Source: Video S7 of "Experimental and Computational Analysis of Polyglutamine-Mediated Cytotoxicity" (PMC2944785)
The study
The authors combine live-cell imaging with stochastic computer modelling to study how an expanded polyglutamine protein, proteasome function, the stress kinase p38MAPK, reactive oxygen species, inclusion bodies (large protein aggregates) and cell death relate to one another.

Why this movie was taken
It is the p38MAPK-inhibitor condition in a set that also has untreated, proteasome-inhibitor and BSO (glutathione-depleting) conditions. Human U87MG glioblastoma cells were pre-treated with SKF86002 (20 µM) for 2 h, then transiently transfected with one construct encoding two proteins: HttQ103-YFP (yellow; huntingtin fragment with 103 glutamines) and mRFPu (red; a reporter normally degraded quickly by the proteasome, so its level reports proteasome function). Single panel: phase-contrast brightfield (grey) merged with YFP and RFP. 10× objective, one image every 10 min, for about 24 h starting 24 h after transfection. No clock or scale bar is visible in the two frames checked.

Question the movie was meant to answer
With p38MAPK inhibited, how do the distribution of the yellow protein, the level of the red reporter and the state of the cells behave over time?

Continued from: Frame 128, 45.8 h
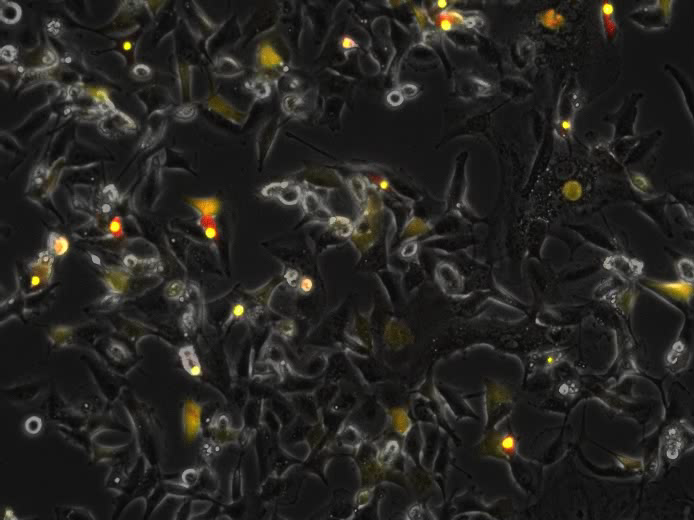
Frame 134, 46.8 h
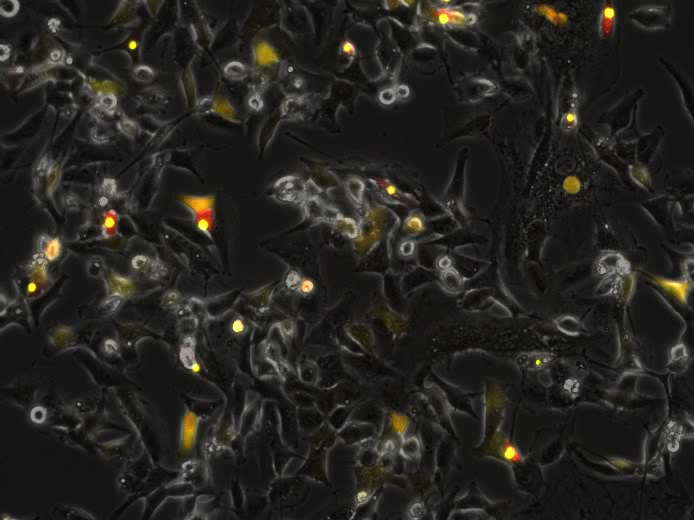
No cell clearly starts a new HttQ103-YFP inclusion, and the left-centre pair gives the most useful evidence. About 1.5 h after the lower cell aggregated, its inclusion is still flanked by strong mRFPu, while the touching partner remains soluble and mixed, so there is no sign of the inclusion seeding its neighbour. The left host still holds mRFPu about 10 h after aggregating, and mRFPu around the lower-right inclusion is still climbing, again without visible recovery of clearance. A modest expresser right of the central cluster rounds by 46.6–46.8 h, which may explain its brighter HttQ103-YFP without aggregation. The upper-right host also rounds around its inclusion from about 46.3 h.

The lower-left two-lobed body narrows and looks crumpled by 46.8 h, with the inclusion intact at its edge; whether it is dying or only changing shape, and whether it is the host, remain unresolved.

Among cells without visible reporter, an oval cell right of centre becomes paired by 46.6 h, consistent with division. A spindle-shaped body at left abruptly loses refractility by 46.5 h, leaving a dim round remnant, probably lysis. A right-hand cluster becomes larger and more blebbed, suggesting further death.

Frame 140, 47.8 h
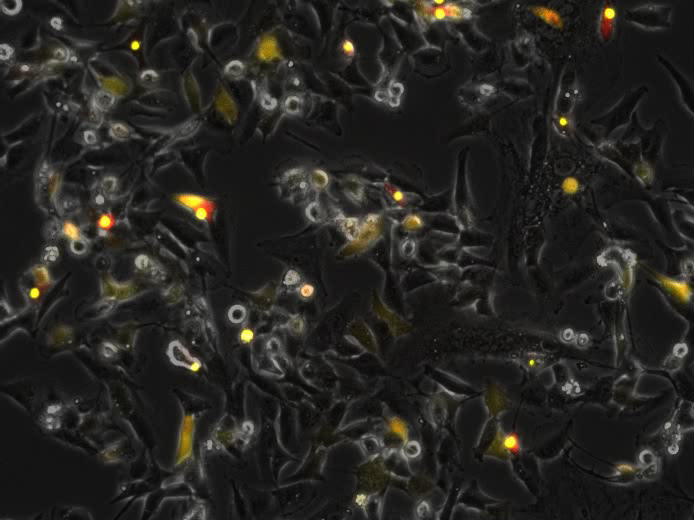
HttQ103-YFP starts no clear new inclusion in any cell. The touching partner in the left-centre pair stays mixed and soluble about 2.5 h after its neighbour aggregated, so seeding between them still has no support. The left host rounds around its inclusion by 47.3 h and keeps strong mRFPu about 11 h after aggregating, while the upper-right host flattens again around its inclusion by 47.5 h. Under p38MAPK inhibition, cells can therefore outlast aggregation for hours, and mRFPu-rich hosts do so without visibly recovering proteasome function; that survival cannot be credited to the inhibitor without counts from untreated cells.

The far-left mRFPu-rich cell rounds fully by 47.1 h, then narrows again without an inclusion. In the central cluster, a modest expresser newly rounds, from stress or mitosis.

The lower-left two-lobed body regains a smooth, elongated outline by 47.8 h with the inclusion at its tip, which argues against simple collapse and favours it as host, though its viability is uncertain.

Among cells without visible reporter, the top-centre cell that rounded earlier divides by 47.1 h, and one at right rounds by 47.1–47.3 h and is paired by 47.8 h. A round lower-left cell becomes lobed and ragged at 47.8 h, either dying or exiting mitosis.

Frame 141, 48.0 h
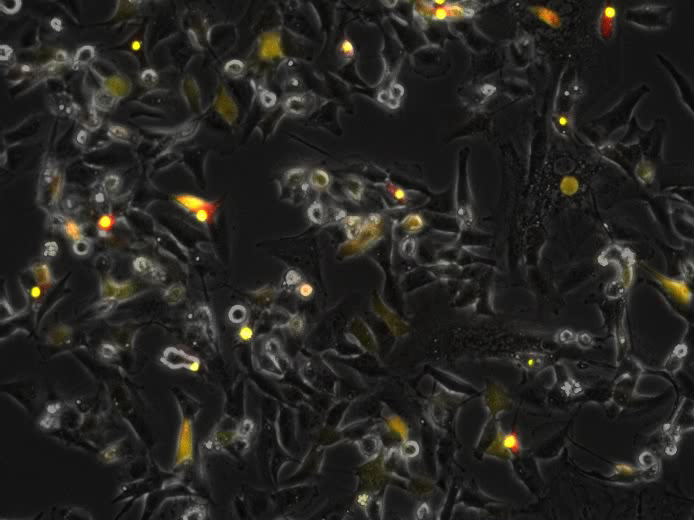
The system is essentially unchanged over these last ten minutes or so, and no expresser clearly starts a new HttQ103-YFP inclusion. The left host and the lower cell of the left-centre pair still hold strong mRFPu beside compact inclusions, about 11 and 2.5 h after aggregating. The pair's touching partner stays soluble, and its aggregated neighbour keeps a spread, pointed outline, so it is still attached. Inclusion formation has therefore not visibly restored reporter clearance in these cells, nor quickly detached them.

The lower-left elongated body swings slightly and its inclusion moves with it at the same tip. This further supports it as the host, although movement alone does not show that the cell is alive.

Among cells without visible reporter, the right-hand pair from 47.8 h stays paired and its bright outlines dim, consistent with daughters starting to flatten. One upper-left cell newly becomes round and refractile, perhaps entering mitosis, but its fate cannot be read from this frame.

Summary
HttQ103-YFP starts soluble in expressing U87MG cells at 24 h, then condenses cell by cell into inclusions. The first clear foci appear at about 26.7–28 h; others follow at 31–32, 36–36.5, 40 and 43.4–45.1 h, leaving fourteen inclusion-bearing cells by 48 h, two of which entered the field already carrying one. In strong expressers a focus usually drains the diffuse pool within about an hour, at fastest 20–30 minutes, which fits rare nucleation followed by rapid growth; a weak expresser took over two hours, and the lower-right host built its inclusion from several foci. mRFPu, normally destroyed by proteasomes, accumulates in a subset of expressers, several hours before aggregation in some, and mostly stays outside the inclusion. Many inclusion hosts remain attached, and some round and re-spread. Other expressers stay soluble to the end. Cells without visible reporter divide throughout; some become ragged and apparently die, while others bleb and recover.

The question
The movie answers this partly. With p38MAPK inhibited, HttQ103-YFP still moves from diffuse to compact (compare 24.0, 33.9 and 48.0 h). mRFPu rises in some expressers before or without inclusions (left cell at 33.9 h; left-centre pair at 39.6 and 44.7 h). After aggregation it persists in the left host (36.7–48.0 h) and keeps climbing in the lower-right host, roughly eightfold in displayed signal between 33 and 48 h, long after soluble polyglutamine was drained, so unmasking cannot explain that rise. The left-centre and upper-right hosts show only faint, roughly constant mRFPu throughout; they more likely never accumulated much than recovered. Many hosts survive for hours. In the untreated companion movie, about ten inclusions are present at 24 h and about fifty at 48 h, with more mRFPu. That is in the direction expected if inhibition reduces aggregation and impairment, but the untreated field starts with far more, and brighter, expressing cells, so the two fields alone cannot establish the effect; rates per cell matched for expression are needed. Survival was not compared, and apparent death in cells without visible reporter also blurs toxicity.

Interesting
Touching cells nucleate independently. In the left-centre pair, the lower cell aggregates at 45.1–45.3 h while its partner stays soluble to 48.0 h. This suggests chance nucleation within each cell, without rapid seeding between them. Confidence is moderate, from one pair and a short follow-up. Onset times could be compared in many touching and separated pairs matched for expression.

Giant flat cells round up, become lobed and re-spread (about 26–30.7 h and 32.7–37 h). They are probably polyploid cells attempting mitosis. In the first, one lobe leaves the field; in the second, both lobes flatten into a granular sheet, so cytokinesis cannot be judged in either. Histone and membrane labels would show it, with untreated cells testing whether the inhibitor contributes.

A smooth, round HttQ103-YFP-positive body lies over the upper-right giant granular cell. It traces back to a separate spread expresser (28.6 h) that drew in its tail and rounded by about 35–36 h without a bright phase rim, beside the giant's own visible nucleus, so it is not that nucleus. It later tightens and swells reversibly (45.1 and 45.8 h). It could be an engulfed cell, or one lying over or under the giant. In entosis the inner cell usually sits in a large vacuole and the outer nucleus becomes crescent-shaped (PMC10907354); neither is obvious here, so confidence in engulfment is low to moderate. Confocal sections with membrane, nuclear and lysosomal markers would distinguish these.

